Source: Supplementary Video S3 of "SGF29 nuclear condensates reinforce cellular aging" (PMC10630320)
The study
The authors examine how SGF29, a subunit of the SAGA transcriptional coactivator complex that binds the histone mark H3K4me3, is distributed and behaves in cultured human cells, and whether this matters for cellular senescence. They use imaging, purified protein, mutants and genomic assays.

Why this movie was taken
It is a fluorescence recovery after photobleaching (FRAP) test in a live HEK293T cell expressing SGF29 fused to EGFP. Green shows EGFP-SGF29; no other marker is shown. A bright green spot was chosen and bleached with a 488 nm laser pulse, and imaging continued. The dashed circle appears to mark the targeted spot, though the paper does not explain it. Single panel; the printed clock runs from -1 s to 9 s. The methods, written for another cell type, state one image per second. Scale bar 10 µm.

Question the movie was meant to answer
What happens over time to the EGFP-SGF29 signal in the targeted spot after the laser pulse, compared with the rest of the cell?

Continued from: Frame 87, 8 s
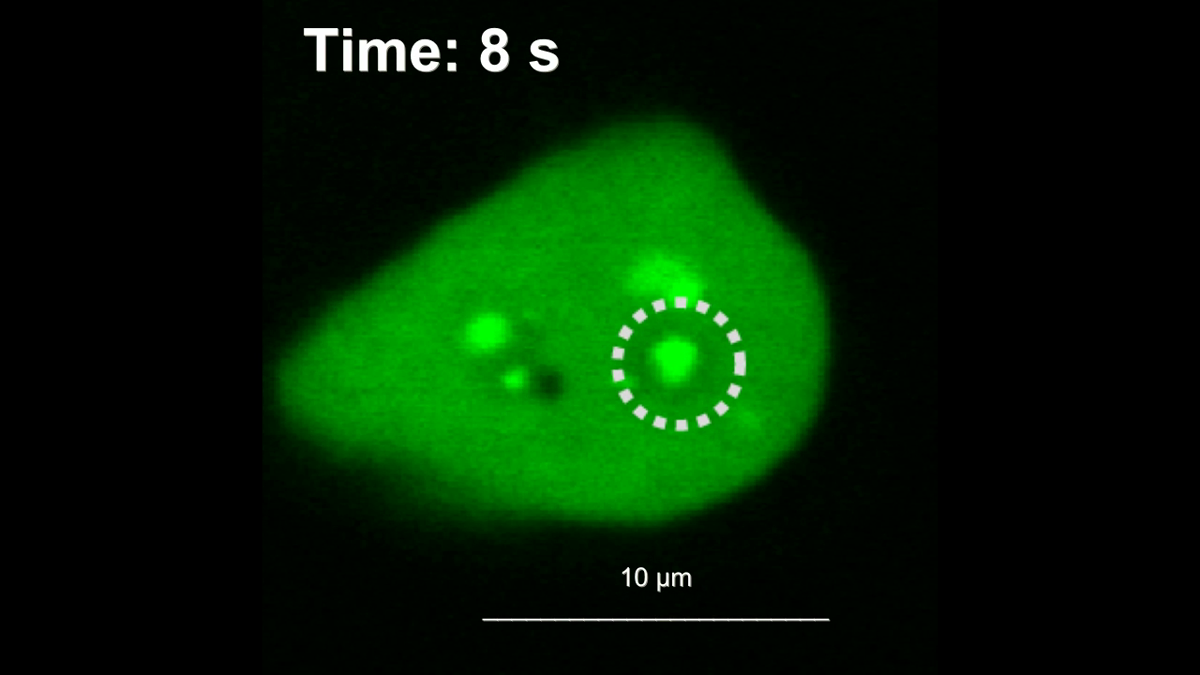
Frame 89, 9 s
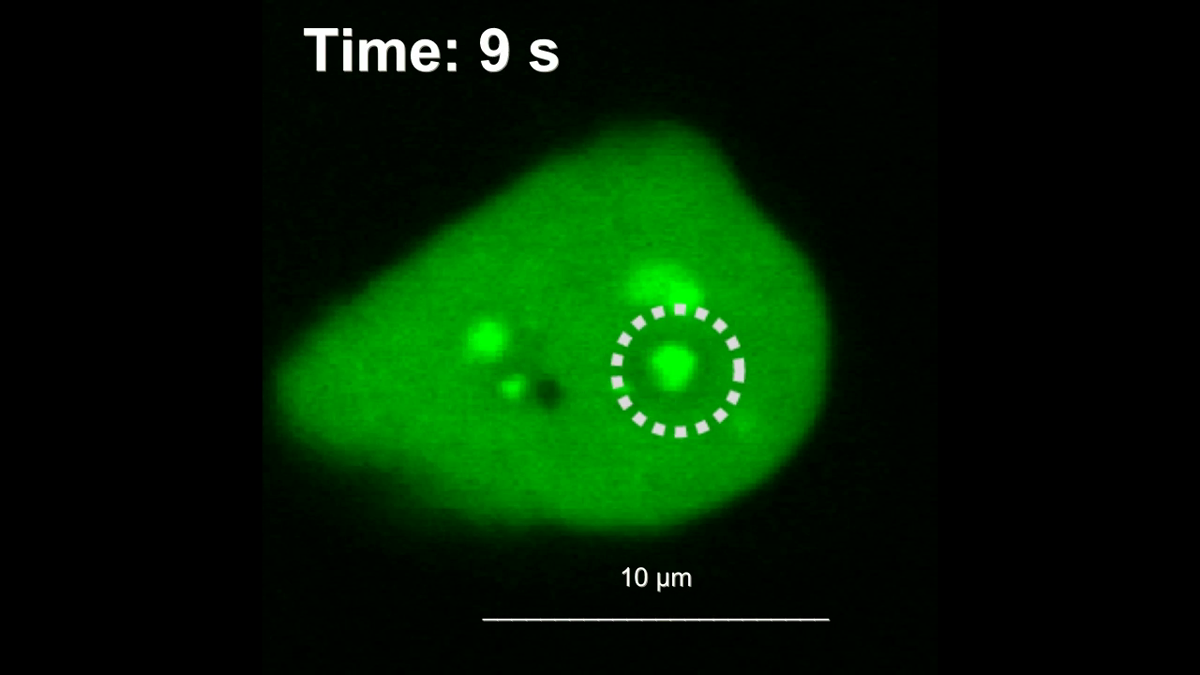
SGF29 in the targeted focus holds its plateau: a second new exposure in a row shows no clear gain, and the body keeps its displayed brightness and slight taper. Its bright area is about two-thirds of the pre-bleach area. The large untouched focus, which matched the target before the pulse, has shrunk over the test to about 60% of its own starting bright area, so the two again look alike. That is what full exchange through a shared pool would give, with bleached molecules now spread among all the foci. A change in depth, as the cell drifts another 0.2 µm or so, could also have shrunk the untouched focus, and saturation could still mask an immobile remainder.

Over the whole test, unbleached SGF29 restored most of the focus's signal, with the largest gains in the first two to three seconds. This argues against a locked aggregate and fits a liquid-like condensate, but fast binding to a fixed scaffold remains possible. The dilute pool is now nearly even across the cell. The dim ring persists at little more than its pre-bleach depth, so it is weak evidence for slow or bound SGF29 outside the focus.

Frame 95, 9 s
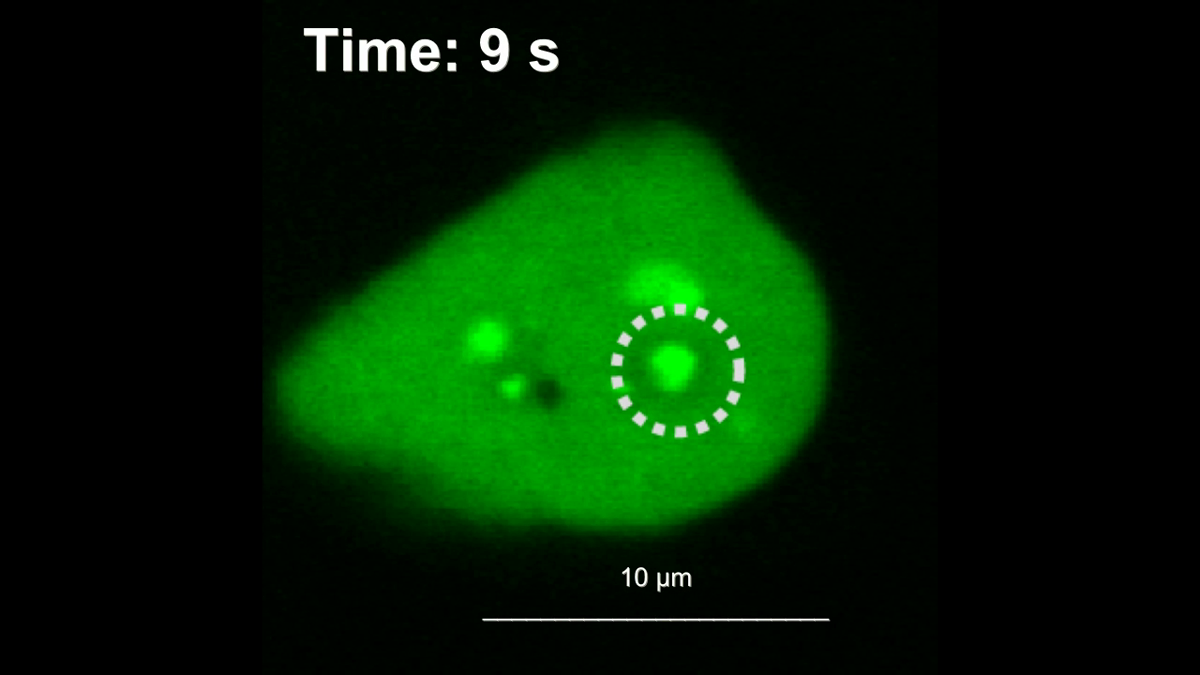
EGFP-SGF29 shows no measurable exchange over this interval. The clock stays at 9 s, and the target, its neighbours and the fine grain are unchanged, so this is probably the last exposure held on screen and adds nothing to the evidence for a plateau.

The core of the focus was at display saturation before bleaching and is again now, so the movie supports a large mobile fraction but can't give its size. Fast reversal of EGFP dark states can also inflate early recovery, though it would not move signal from the far end of the cell to the bleached side.

The movie also follows only one focus in one cell, and recovery alone can't say what holds SGF29 there. If self-association does, mutants that weaken it should lose the foci. If H3K4me3 binding anchors SGF29, mutating the tandem Tudor domain should change its residence time; in U2OS nuclei without such foci, deleting it reduced the slow, chromatin-associated pool (PMC5599802). Any link to senescence would need a separate test.

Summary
SGF29 in this HEK293T cell forms two pools, a dilute one throughout the outlined body and a concentrated one in foci, and the movie shows protein passing between them. At -1 s the targeted focus, about 1.3 µm across, was at display saturation. The pulse at 0 s destroyed most of its EGFP signal and dimmed the dilute pool well beyond the circle, by about a quarter 2 to 4 µm away and hardly at all at the tapered end. The neighbouring pair dimmed too. Unbleached SGF29 re-entered within about a second, first on the side facing the pair. By 4 s the core was bright and the opposite lobe mostly filled. Gains were small after 5 s, with an apparent plateau by 7 to 9 s.

The focus kept its place while its molecules turned over. Most of the returning molecules probably came through the dilute pool, which evened out across the cell in about 9 s, since new synthesis is far too slow. Weak, short-lived contacts in a liquid-like condensate would explain this, but so would rapid binding to clustered sites, which whole-focus bleaching can't tell apart (PMC9758202). Each of the twelve distinct images was held on screen while the clock ran on, so times are approximate.

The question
The EGFP-SGF29 signal in the targeted spot falls sharply and then returns in place, mostly within two to four seconds. Its core is again saturated, but its bright area ends at about two-thirds of the starting one. Compare -1 s with the early 0 s image, then 1, 4, 7 and 9 s. The rest of the cell is not a constant reference: the dilute pool loses about 14% on average and does not regain it, and the large distant focus shrinks steadily to about 60% of its starting bright area, so it and the target look alike at both ends. The movie answers clearly that recovery is fast and substantial, and suggests the target nearly matches unbleached foci, but saturation, drift and coarse timing prevent a reliable mobile fraction or half-time. It shows one focus in one cell.

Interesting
First, the bleach made a cell-wide gradient that relaxed from about 36 display units to about 2, while the average dilute signal stayed almost constant. That fits diffusion of roughly 1 to 3 µm²/s, between the fast and slow SGF29 pools measured in U2OS nuclei (PMC5599802). My confidence is moderate, because display values may not be linear. Unsaturated raw images would test this.

Second, a dim ring around the target was about 6% deep before the pulse and about 10% at the end, with a fainter one around the untouched focus. Most of it is therefore not left from the bleach; it could be a shell holding less SGF29 or an optical effect. My confidence is moderate for the timing and low for the cause. Unsaturated radial profiles with a second, unrelated fluorescent protein would separate these.

Third, in the companion hMPC movie a bleached nuclear focus and the dilute protein around it refill more slowly, still rising between 10 and 18 s. Expression level, compartment, binding or bleach size could explain the difference from this cell. My confidence is low. Matched bleaching in both cell types with a DNA marker would test this.

